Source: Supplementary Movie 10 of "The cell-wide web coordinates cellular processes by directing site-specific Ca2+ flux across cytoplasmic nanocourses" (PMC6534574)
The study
The authors image calcium signals in different regions of single smooth muscle cells acutely isolated from the pulmonary arteries of adult male rats, and test how drugs and hormones alter these signals.

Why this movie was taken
To follow one living cell during application of Angiotensin II, a vasoconstrictor (30 µM in the matching figure). The cell is loaded with Fluo-4, a calcium indicator whose fluorescence reports cytoplasmic calcium. It is a single panel showing a deconvolved confocal z section, with Fluo-4 intensity in pseudocolour (arbitrary units). No colour key is visible in the frames seen; the colours appear to run from black and blue (low) through purple and red to orange and yellow (high). No separate nuclear marker is visible. The stated sampling rate is 0.5 Hz (about 2 s per image) at 22 °C; that each of the 36 movie frames is one image is likely but not stated. No clock, scale bar or mark for drug addition is visible in the frames seen.

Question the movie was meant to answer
Does Fluo-4 signal or the cell's outline change during exposure to Angiotensin II, and if so where and when?

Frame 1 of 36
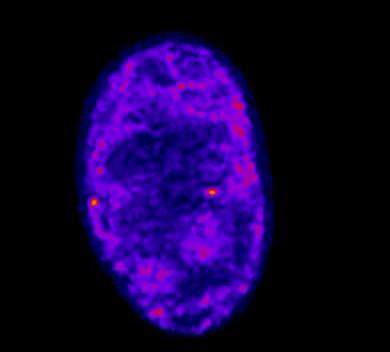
This pulmonary artery smooth muscle cell appears to be near rest, with low Fluo-4 signal through most of the cell, so bulk cytoplasmic calcium is probably low, though the pseudocolour is uncalibrated and the time of drug addition is unmarked. A resting cell holds calcium down by pumping it out across the plasma membrane and into the sarcoplasmic reticulum (SR), the main store. In smooth muscle generally, Angiotensin II acts through AT1 receptors and Gq to make IP3, which opens SR release channels. In pulmonary artery myocytes, however, SR depletion plus ryanodine receptor block abolished Angiotensin II calcium signals (PMC7587525), so ryanodine receptors probably matter most here. Calcium-calmodulin then activates myosin light chain kinase, and myosin pulling on actin shortens the cell. The movie asks whether, where and when this happens here.

Fluo-4 is already uneven: the cell's rim and patches of cytoplasm are brighter than a broad, dim central region. This is probably the nucleus, since nucleoplasm in these cells rests dimmer than cytoplasm (PMC7587525), although no marker confirms it. Two small foci stand out, one at the cell margin and one deeper, beside the dim region. They could be local SR release near the plasma membrane and nucleus, or dye trapped in organelles; one frame cannot tell. The smooth oval outline is the baseline for judging contraction.

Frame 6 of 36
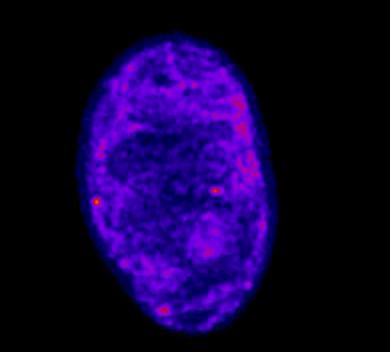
The cell still shows no calcium response over these roughly 10 s: neither a cell-wide Fluo-4 rise nor a spreading wave appears, and the oval outline keeps its shape without measurable shortening. Either Angiotensin II has not yet arrived, or its signalling has not yet released enough calcium to see; without a mark for drug addition, the movie cannot separate these.

The two bright foci stay at the same sites in every frame, flickering and ending somewhat dimmer. That persistence weakens the idea that each is a single brief release event, since calcium sparks in smooth muscle typically last well under a second. Dye held in a calcium-rich organelle, or repeated release at a fixed SR site, fits better, but sampling every 2 s cannot decide. The slight dimming could be bleaching or a small focus shift. The dim centre and brighter peripheral patches also persist, suggesting stable differences in dye or organelle content, perhaps with local calcium differences.

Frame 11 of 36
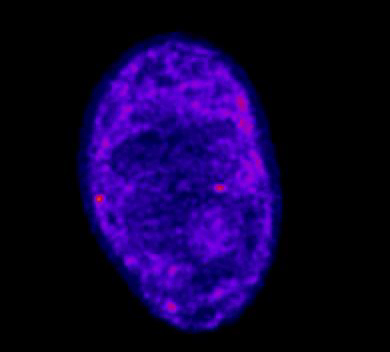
The cell still shows no calcium response about 20 s into the movie: bulk Fluo-4 signal stays low, slightly lower if anything, and no local rise grows or spreads. Receptor-driven SR release has therefore either not begun or remains too small or brief to detect at one image every 2 s.

The foci at the margin and beside the dim region persist, as does a weaker third near the narrower pole. Their fixed arrangement argues against single release events, but not between dye-loaded organelles and fixed release sites: in resting pulmonary artery myocytes, stationary hotspots fluctuate over seconds and disappear when ryanodine receptors are blocked (PMC7587525). The interior patch near that pole loses its small bright spots by the end, but they had flickered throughout, so this may be noise, bleaching or a slight focus change rather than calcium removal.

All these landmarks shift slightly in the same direction, a little more toward the narrower pole. This looks mostly like drift with slight rotation or tilt; without clear shortening, it is not evidence that myosin has begun contracting the cell.

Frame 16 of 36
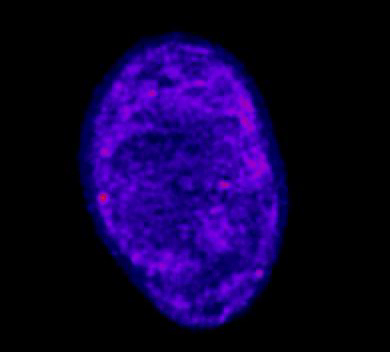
The cell still shows no Angiotensin II-type calcium response about 30 s into the movie. Bulk Fluo-4 signal stays low, with no cell-wide rise or spreading wave, so any receptor-driven SR release remains below what this sampling can detect.

The two main foci keep their places relative to the rim and dim centre and only flicker: the marginal one peaks briefly midway, while the deeper one dips and partly recovers. This still fits lasting dye- or calcium-rich structures best. The weaker focus near the narrower pole fades steadily into its surroundings, so my earlier grouping of it with the persistent foci was too firm. A small rim spot on the opposite flank of that pole brightens, dims and brightens again at one site. These could be weak local calcium changes, but a slight shift of the optical section could also produce them.

The landmarks move sideways together with a slight rotation, and the oval does not clearly shorten, so this is probably drift rather than contraction.

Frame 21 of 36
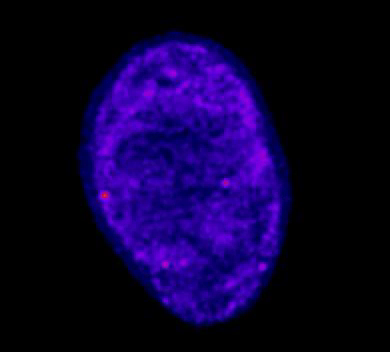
The cell remains without a detectable Angiotensin II response at about 40 s. Bulk Fluo-4 signal stays low and dips slightly by the end, mainly in the brighter rim patch and the interior patch nearer the narrower pole. SR release would be expected to raise these regions, so the dimming more likely reflects bleaching or a small focal shift than signalling, though slight calcium removal is possible.

The marginal and deeper foci persist, as does the small rim spot. On the marginal focus's side, a spot in the cytoplasm toward the narrower pole appears, weakens, then stays visible over the last three images, joined finally by a fainter neighbour. Nothing spreads from them, so they could be weak repeated release or dye-rich organelles moving through the section.

Landmarks near the two poles shift in opposite sideways directions, indicating slight rotation. The narrower end also draws in: since the first image the oval has become about 3% shorter and 5% wider at nearly constant area. That gradual change, present before any calcium rise, suits tilt or settling at least as well as weak contraction.

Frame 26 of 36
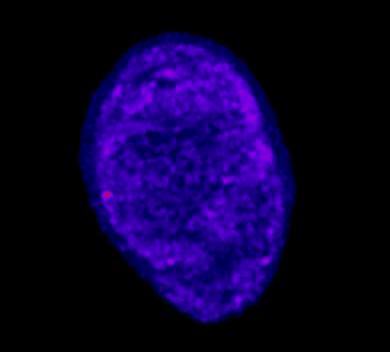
The cell still shows no detectable Angiotensin II response at about 50 s: Fluo-4 signal in the bulk cytoplasm stays low, and no wave crosses the cell. The rim between the deeper focus and the broader pole brightens modestly over the first two images of this interval, with two neighbouring spots at its peak, then settles back. This could be brief SR release near the plasma membrane that fails to recruit neighbouring channels, but it barely exceeds the usual flicker.

The deeper focus dims again but remains just visible at its old place, now little brighter than random flecks around it. Its slow decline over the whole movie, steeper than the loss of bulk signal, fits a structure leaving the optical section, bleaching or releasing less calcium. The marginal focus and the cytoplasmic spot near the narrower pole persist, the latter dimmer.

The narrower pole shifts sideways and draws in slightly, while the cell looks marginally wider. Weak contraction could do this, but without a calcium rise, rotation or tilt remains likelier.

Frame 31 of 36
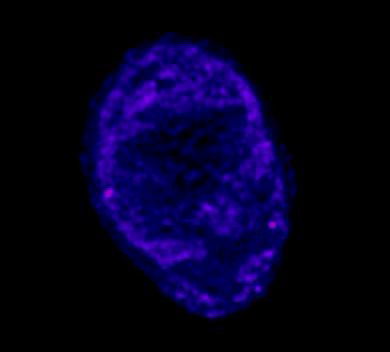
The cell still gives no calcium rise or wave for about 8 s, then its mean Fluo-4 signal falls by roughly 40% in the last image. Signal drops by nearly the same amount almost everywhere, slightly more in the presumed nuclear region, so that already dim region goes nearly dark while rim, patches and a few foci stand out. A diffuse component has disappeared. It could be bulk calcium: a rapid fall has been reported in these myocytes under Angiotensin II and read as possible preloading of the SR (PMC7587525). But the surrounding haze dims and the texture sharpens too, so a change in recording or deconvolution is at least as likely; a focus shift is less so, because the same landmarks remain.

Before the drop, brief spots appear on the rim opposite the marginal focus toward the broader pole. On the same flank, nearer the narrower pole, one spot strengthens and then stays at one site, beside the older rim spot. Brief spots could be noise, but the lasting one suggests a fixed release site or dye-rich structure. The marginal focus persists, whereas the cytoplasmic spot is lost from the third image on, weakening its reading as a fixed organelle. The outline barely changes, giving no sign of contraction.

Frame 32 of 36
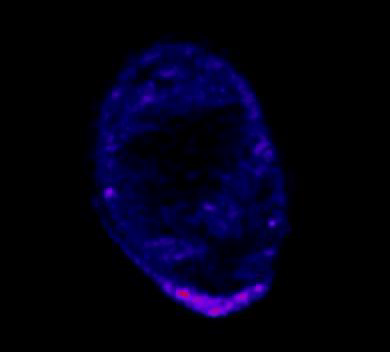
The cell now gives its first clear calcium response: within one image, about 2 s, Fluo-4 signal roughly doubles in a crescent along the cytoplasm close beneath the membrane at the narrower pole, also exceeding its level before the recent dimming. Its brightest foci lie at or near rim spots that were already faintly visible, suggesting that established release sites became active together. Angiotensin II could open ryanodine receptors in peripheral SR, with calcium recruiting neighbouring channels; in these myocytes its calcium signals need ryanodine receptors and are blocked by a cyclic ADP-ribose antagonist (PMC7587525). IP3 receptors or calcium entry could produce the same pattern here. The onset is too fast for this sampling to show where it began or which way it spread.

The rise stays local, with no increase in the deeper cytoplasm or presumed nuclear region. Signal elsewhere falls further, but if deconvolution or display scaling changed with the bright crescent, that need not mean falling calcium. The marginal focus and the lasting flank spot persist without joining the response. The oval does not clearly shorten, so contraction is not yet evident.

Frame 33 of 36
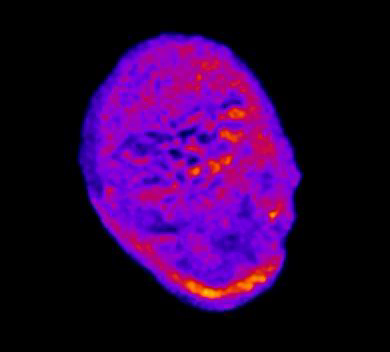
The cell's local calcium response becomes cell-wide within one image, about 2 s. Fluo-4 signal rises throughout the cytoplasm and in the presumed nuclear region, while the crescent at the narrower pole brightens further. The order fits recruitment beyond the pole, probably by calcium from open SR channels acting on neighbouring ryanodine receptors, though calcium entry could contribute. A simple wavefront is not evident: cytoplasm just inside the crescent is dimmer than several new deep foci. These hotspots, in and beside the presumed nuclear region, may mark perinuclear SR or nuclear-envelope release sites; dark gaps among them could be nucleoplasm, organelles or deconvolution texture. The lasting flank spot nearer the narrower pole also brightens, so established sites can join after all.

A dim margin outside the crescent resembles the one that lined the cell before the response, so it need not be new bulging. It fits a zone beside the membrane that responds weakly, as reported for Angiotensin II in these cells (PMC7587525), or edge blur. One flank becomes scalloped, which could be early contraction. Length barely changes, and the cell is only 2-3% wider than before the dimming; its apparent jump in width comes mostly from edges becoming visible again.

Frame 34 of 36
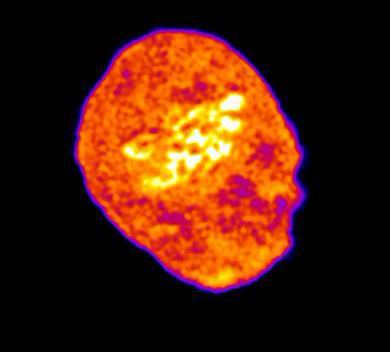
The cell's calcium response intensifies sharply within one image, about 2 s, with Fluo-4 signal high throughout the cytoplasm and highest in and beside the presumed nuclear region, where the brightest points reach the top of the display. The deep foci join a branching network that keeps the earlier layout of bright strands and gaps but has moved toward the broader pole by about 4% of cell length, as if contraction were displacing the nucleus. This fits regenerative SR release, probably through ryanodine receptors opened by calcium. In these myocytes, narrow cytoplasmic channels follow nuclear-envelope invaginations through the nucleus (PMC7587525), a good candidate for this network; calcium inside the nucleoplasm, where Fluo-4 binds calcium more readily (PMC6373492), is the alternative. The crescent, which led the response, no longer dominates; dim patches in the narrower half may be organelles excluding dye.

Contraction is now better supported: the narrower pole draws in, shortening the oval by roughly 5%, while its width increases slightly and the scalloped flank indents further. Calcium-calmodulin-driven myosin would do this, and it follows the calcium rise, although tilt or focus could contribute.

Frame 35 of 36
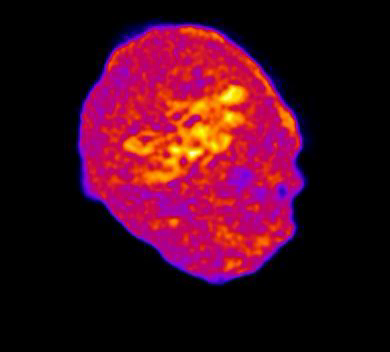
The cell's calcium response is already subsiding: Fluo-4 signal falls by about a quarter throughout the cytoplasm within one image, about 2 s, though it stays well above the pre-response level. Release has probably slowed as SR channels close or stores run down, while SR and plasma membrane pumps clear calcium; changed focus or scaling could exaggerate the fall.

The branching network in the presumed nuclear region dims by about the same fraction and keeps its layout. Calcium there is therefore not visibly cleared more slowly than elsewhere, as might be expected if it lies in cytoplasmic channels open to the rest of the cell, though uneven dye would look similar. The decline is smaller in patches near the narrower pole and in a strip beneath the membrane running from the scalloped flank toward and around the broader pole. That strip did not stand out at the peak, so late local release or calcium entry may support it. The dim patches persist, supporting dye-excluding organelles.

The oval shortens by only another 2% or so, its indentations deepen, and a dim bulge appears on the opposite flank. Myosin-driven tension, which can outlast the calcium peak, may be squeezing out small blebs, although tilt remains possible.

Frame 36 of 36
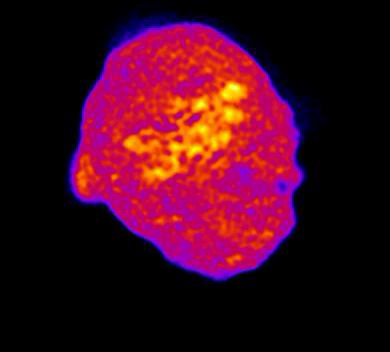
The cell is still in its calcium response, but the fall has stopped for now. Fluo-4 signal in the bulk cytoplasm stays near its last level, well above the pre-response level, so SR release or calcium entry may now nearly balance pumping. The strip beneath the membrane near the scalloped flank and broader pole fades, so any extra release or entry there was brief. The network in the presumed nuclear region keeps its layout and dims only slightly, staying in step with the cytoplasm rather than outlasting it.

The clearest change is on the opposite flank, where the dim bulge swells within about 2 s into a rounded bleb containing bright Fluo-4 patches. Myosin tension probably raises internal pressure and pushes cytoplasm out where membrane attachment to the cortex is weak. The patches could be locally raised calcium, which in a human cancer cell line rises inside expanding blebs through store-operated entry (PMC7817837), or dye-rich contents moving in. The oval shortens by only about 1%, while the scalloped flank gains another notch. The blebbing supports contraction after the calcium rise, but the movie ends before recovery.

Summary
In smooth muscle, Angiotensin II typically acts through AT1 receptors and Gq to make IP3, which opens SR calcium channels. In pulmonary artery myocytes its signals were abolished by SR depletion plus ryanodine receptor block (PMC7587525), so those receptors probably dominate here. Calcium-calmodulin then activates myosin. If each frame is 2 s, this cell kept low, slowly fading Fluo-4 signal for about 58 s, with a few persistent or flickering foci but no wave. At about 60 s a diffuse part of the signal dropped out. At about 62 s a crescent of calcium signal rose beneath the membrane at the narrower pole. By 64 s the rise was cell-wide, and at 66 s it peaked, strongest in and beside the presumed nuclear region. It fell by about a quarter by 68 s and levelled off, still raised, at 70 s, when the movie ended. This sequence fits local release recruiting the rest of the cell, though calcium entry could contribute. The cell shortened by roughly 8% from 60 to 70 s, mostly in the step to 66 s, its flank became scalloped and a bleb formed, as expected of myosin-driven tension. Over the preceding minute it had slowly shortened by about 5% and widened at constant area while rotating, which may be tilt, settling or weak early contraction.

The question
The movie answers clearly that both Fluo-4 signal and outline change. Frames 1 to 31 show no cell-wide rise. Frame 32 shows the first response, beneath the membrane at the narrower pole; frame 33 shows its cell-wide extent, frame 34 its peak, frame 35 partial decline and frame 36 a plateau. The outline changes mainly from frames 33 to 36, with shortening, notches and a bleb. The movie only partly answers whether Angiotensin II caused this: drug addition is unmarked, there is no vehicle control or receptor block, and only one cell is shown. A cell given the ryanodine receptor 1 agonist Maurocalcine (Supplementary Movie 7) lengthened by about 9% without a wave, so waves and shortening are not inevitable under imaging. The pseudocolour is uncalibrated, partly saturated at the peak, and tilt may contribute to shortening.

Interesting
First, the presumed nuclear region changes from dimmest to brightest, as a network whose layout is already visible at 64 s and then shifts toward the broader pole. It declines in step with the cytoplasm. Nuclear-envelope invaginations holding cytoplasm (PMC7587525) would fit; calcium in the nucleoplasm, where Fluo-4 behaves differently, is the alternative. Confidence in the pattern is high, in its location low. A nuclear dye, an SR marker and nuclear-targeted and cytosolic calcium sensors would test this.

Second, the drop just before the response goes deepest where signal later peaks, while the first crescent occupies the strip that the cell vacates two images later. A review by the same group reports such a fall, suggests the SR may be preloading, and names an extraperinuclear origin for the wave (PMC7587525), possibly from the same recordings. Processing that mixes neighbouring images could also shape both. Confidence is moderate that the response starts at this pole, low on mechanism. Raw images, an SR calcium sensor, faster imaging, calcium-free solution and separate IP3 and ryanodine receptor block would test this.

Third, the bleb forms close to where the persistent marginal focus lay. That focus may mark weak membrane-cortex attachment, or the match may be chance; confidence is low. Membrane and actin markers, with myosin or Rho-kinase inhibition, across many cells, would test it.

